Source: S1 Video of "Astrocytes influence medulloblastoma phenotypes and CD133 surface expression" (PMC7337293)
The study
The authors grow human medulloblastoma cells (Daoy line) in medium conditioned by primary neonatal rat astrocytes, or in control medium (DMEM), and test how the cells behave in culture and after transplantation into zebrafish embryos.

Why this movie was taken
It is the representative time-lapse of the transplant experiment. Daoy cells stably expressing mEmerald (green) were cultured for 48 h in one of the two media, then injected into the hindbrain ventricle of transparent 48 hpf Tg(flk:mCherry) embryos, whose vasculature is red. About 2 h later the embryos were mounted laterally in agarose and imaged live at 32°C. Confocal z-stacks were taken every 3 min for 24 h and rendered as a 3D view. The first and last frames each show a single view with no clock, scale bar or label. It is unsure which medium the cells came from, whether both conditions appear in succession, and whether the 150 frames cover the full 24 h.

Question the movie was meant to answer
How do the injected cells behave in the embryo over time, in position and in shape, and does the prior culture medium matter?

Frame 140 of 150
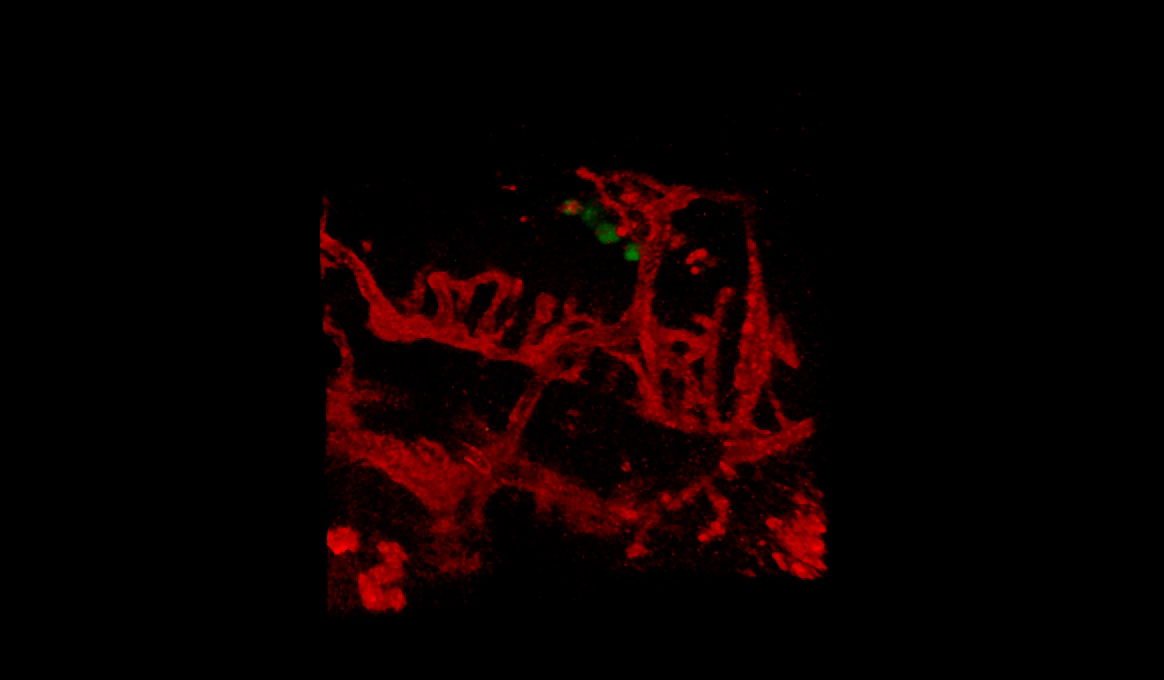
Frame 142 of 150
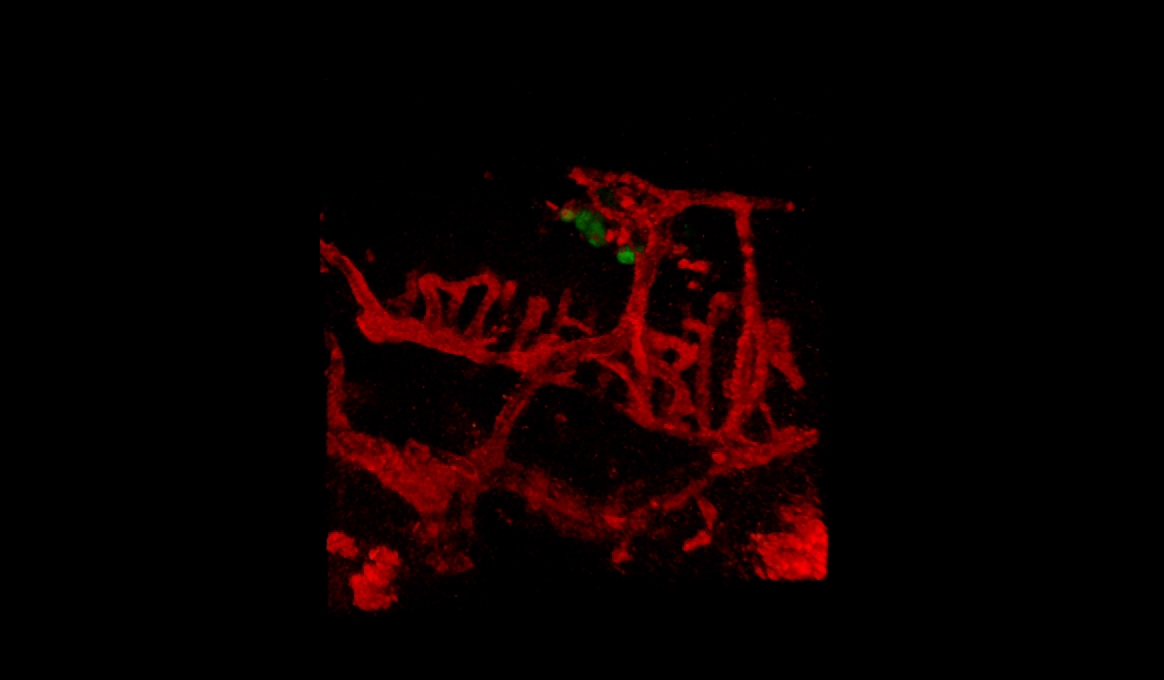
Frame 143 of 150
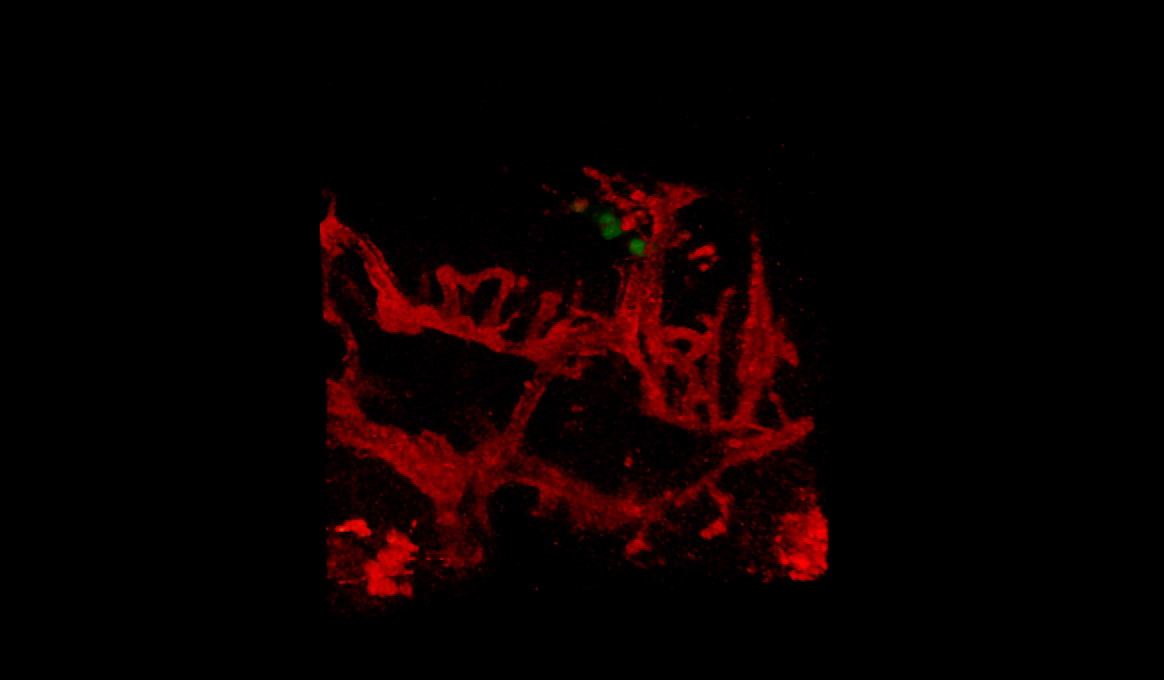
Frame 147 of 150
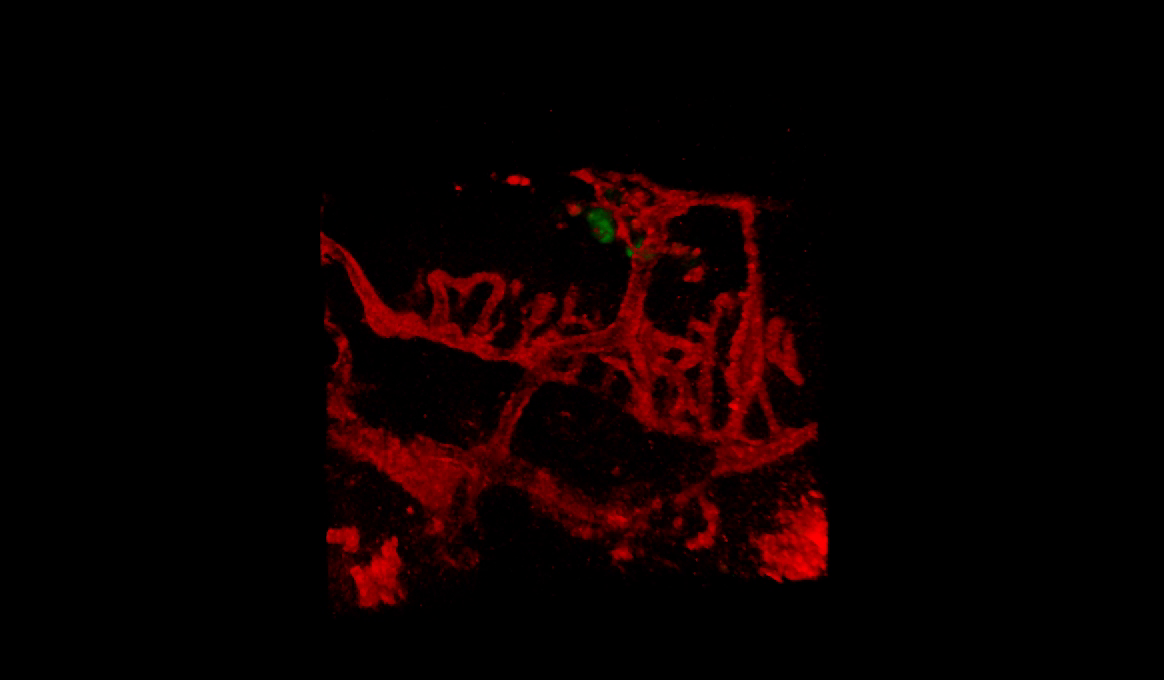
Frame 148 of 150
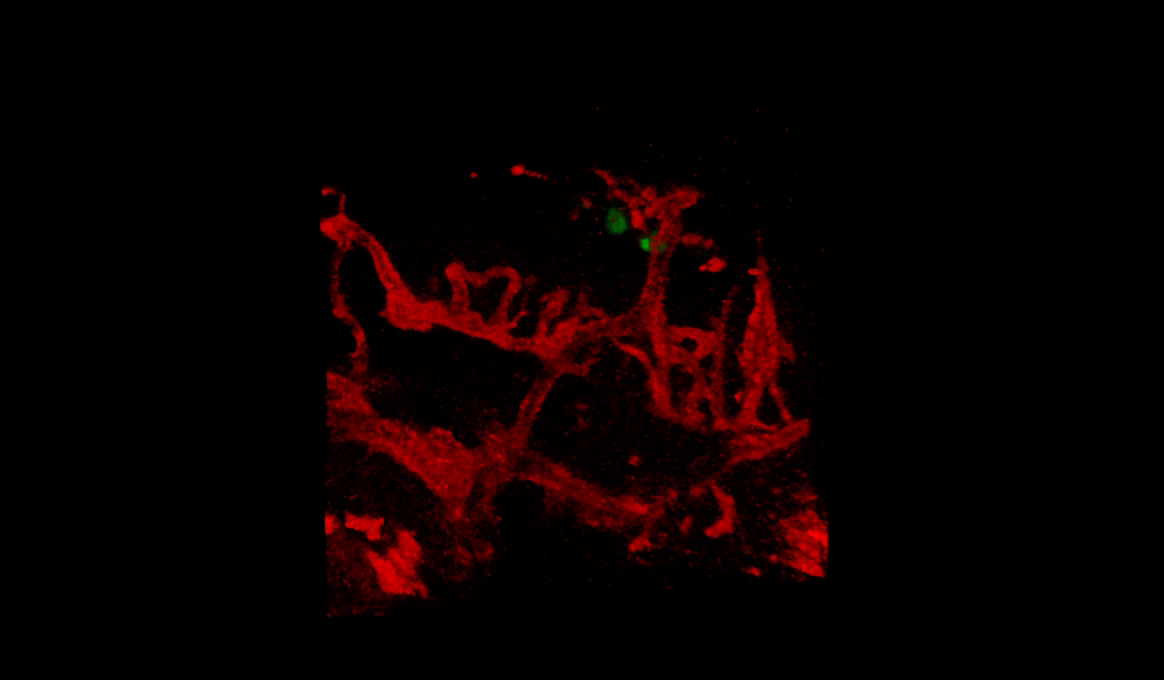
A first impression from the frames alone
A patrolling mCherry-bright cell appears to switch from brief visits to staying, as the outer tumour cell loses its mEmerald. Seen: after many short contacts without lasting loss, mCherry overlaps the outer cell around frames 133-137. The cell becomes mixed-signal (137-142), shrinks, and ends as an mCherry body with little or no mEmerald (147-150). The next tumour cell still shows clear mEmerald in most of these frames. Known: macrophages can engulf human grafts in zebrafish, while mCherry survives acid lysosomes better than GFP-type proteins, so a swallowed mEmerald cell would lose signal quickly. Inference: engulfment or killing with clearance, preceded by some change that made this cell edible. Head tilts overlap the second half, so depth loss is not fully excluded, though the fading begins before them.

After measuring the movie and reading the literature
A host cell seems to swallow a tumour cell
Near the end of the movie one green tumour cell becomes covered by red host-cell signal, and its green then shrinks and vanishes within a lasting red body, which looks like a scavenger cell eating it but is not proven in depth.

The decisive test cannot be run first: there are no z-planes, so green inside a red cell is inferred from a projection. There is also no myeloid or death marker and no second movie. The count is one tumour cell in one embryo.

What is seen is solid. The outermost medulloblastoma cell is overlapped by red in three counted episodes between frames 86 and 133, and its green comes back after all three, incompletely between the second and third. These show what a passing cell does in this render. From frame 134 red appears at one side, and by 136 it covers much of the cell. Green is then 29% down, no more than at 93-95. But now it does not return: it falls to 15% of its frame-133 level at 140 and to 1.3% at 147, whatever disc size is used, while the rest of the chain loses about 30%. Red in the same place persists, and 66-85% of the last green lies under it at 139-144, more than when red is displaced.

Engulfment of a living or dead cell explains this best; I put it at 0.68. Depth loss with a red cell in line is the main rival. The embryo jolts from 137, red itself dips in jolted frames, and at least one other green cell fades hazily without red filling it. It explains less well why the green goes and the red stays. Vessel brightness is stable except at frame 149.

Two parts of the first reader's claim do not hold. No patroller can be seen to change its habit: the likelier source is a dimmer red cell beside the tumour cell in 6 of 6 frames from 128 to 133, coming nearer. Even that link has breaks, at 127 and at 134-135, and a brighter piece touches the cell at 137. And no prior change in the tumour cell is visible; its green is high just before. The neighbour is also a poor control, because cells 2 and 3 overlap after 141.

Fig 2B,C appears to show this same embryo, but neither figure nor text reports the loss; the paper measures movement and protrusions and says some cells left the visible field. The nearest work opened shows microglia in zebrafish brain engulfing human HT1080 cells but not U87 or U251. What remains new is one probable Daoy case. Its use is a caution: cells lost from tracking may include eaten ones. The z-planes of frames 125-150 would settle it.

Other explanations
1. The tumour cell dies first and its corpse is taken up. Contained in the 0.68 and not separable. No shrinkage or fragments before 134.
2. Depth loss or tilt, with an unrelated red cell in line. About 0.17. For: jolts up to 18 px; general dimming of about 30%; red too dips in jolted frames; the upper-left cell at 104-118 fades hazily with no red filling it, and cell 2 dims at 143-148 but reappears as a lobe at 147 and 149. Against: red persists where green is lost, residual green lies under it, and the outer/rest ratio falls 40-fold.
3. Opaque red in front hides green. About 0.08. For: patrollers do this (8,853 at 119, back to 32,100 at 120). Against: the late red is dimmer, green shows through at 136-146, and green does not return by 150.
4. The tumour cell itself becomes red on dying. About 0.05. Against: red is first outside the cell and enters from one edge.
5. Bleaching, bleed-through, display scaling. About 0.02. Vessel red is 109-114 in frames 120-150 except 149 (117); R/G in pure green cells is about 0.1.

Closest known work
Nearest: PMC5124743 (opened, passages). Live imaging of human cells in zebrafish brain: HT1080 cells were engulfed at once by labelled microglia, whereas U87 and U251 were contacted but not phagocytosed. Same: human tumour cells in fish brain, contact versus engulfment. Differs: myeloid reporters, other cell lines, tumour cells in mCherry.
PMC7895829 (opened, passages): macrophages and neutrophils clear SW480 grafts. Differs: colorectal, over days.
PMC4992281 (opened, passages): phagocytes gather at bacteria injected in the hindbrain ventricle at 2 dpf; kdrl:mCherry marks vessels and phagocytes are stained separately. Differs: bacteria.
PMC5457137 (listing only): brain lymphatic endothelial cells take up macromolecules.
Left as new: one probable case with a Daoy medulloblastoma cell at 2-3 dpf; one search on Daoy and zebrafish phagocytes showed none.

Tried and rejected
A check misplaced some centres (frames 128-130) and was replaced by a check. Bleaching and bleed-through: rejected. Repeated frames: none identical in succession in 127-150. Disc size: no effect. Fading before contact: not seen. 'All fading green cells are eaten': rejected; at least the upper-left cell fades with no red filling it. Cell 2 as a second loss: not safe, it reappears as a lobe. An unbroken track of the dim red cell from 125 to 140: not obtained. Region green falls from about 150,000 near frame 80 to about 25,000 at the end, so this cell is only part of the loss.

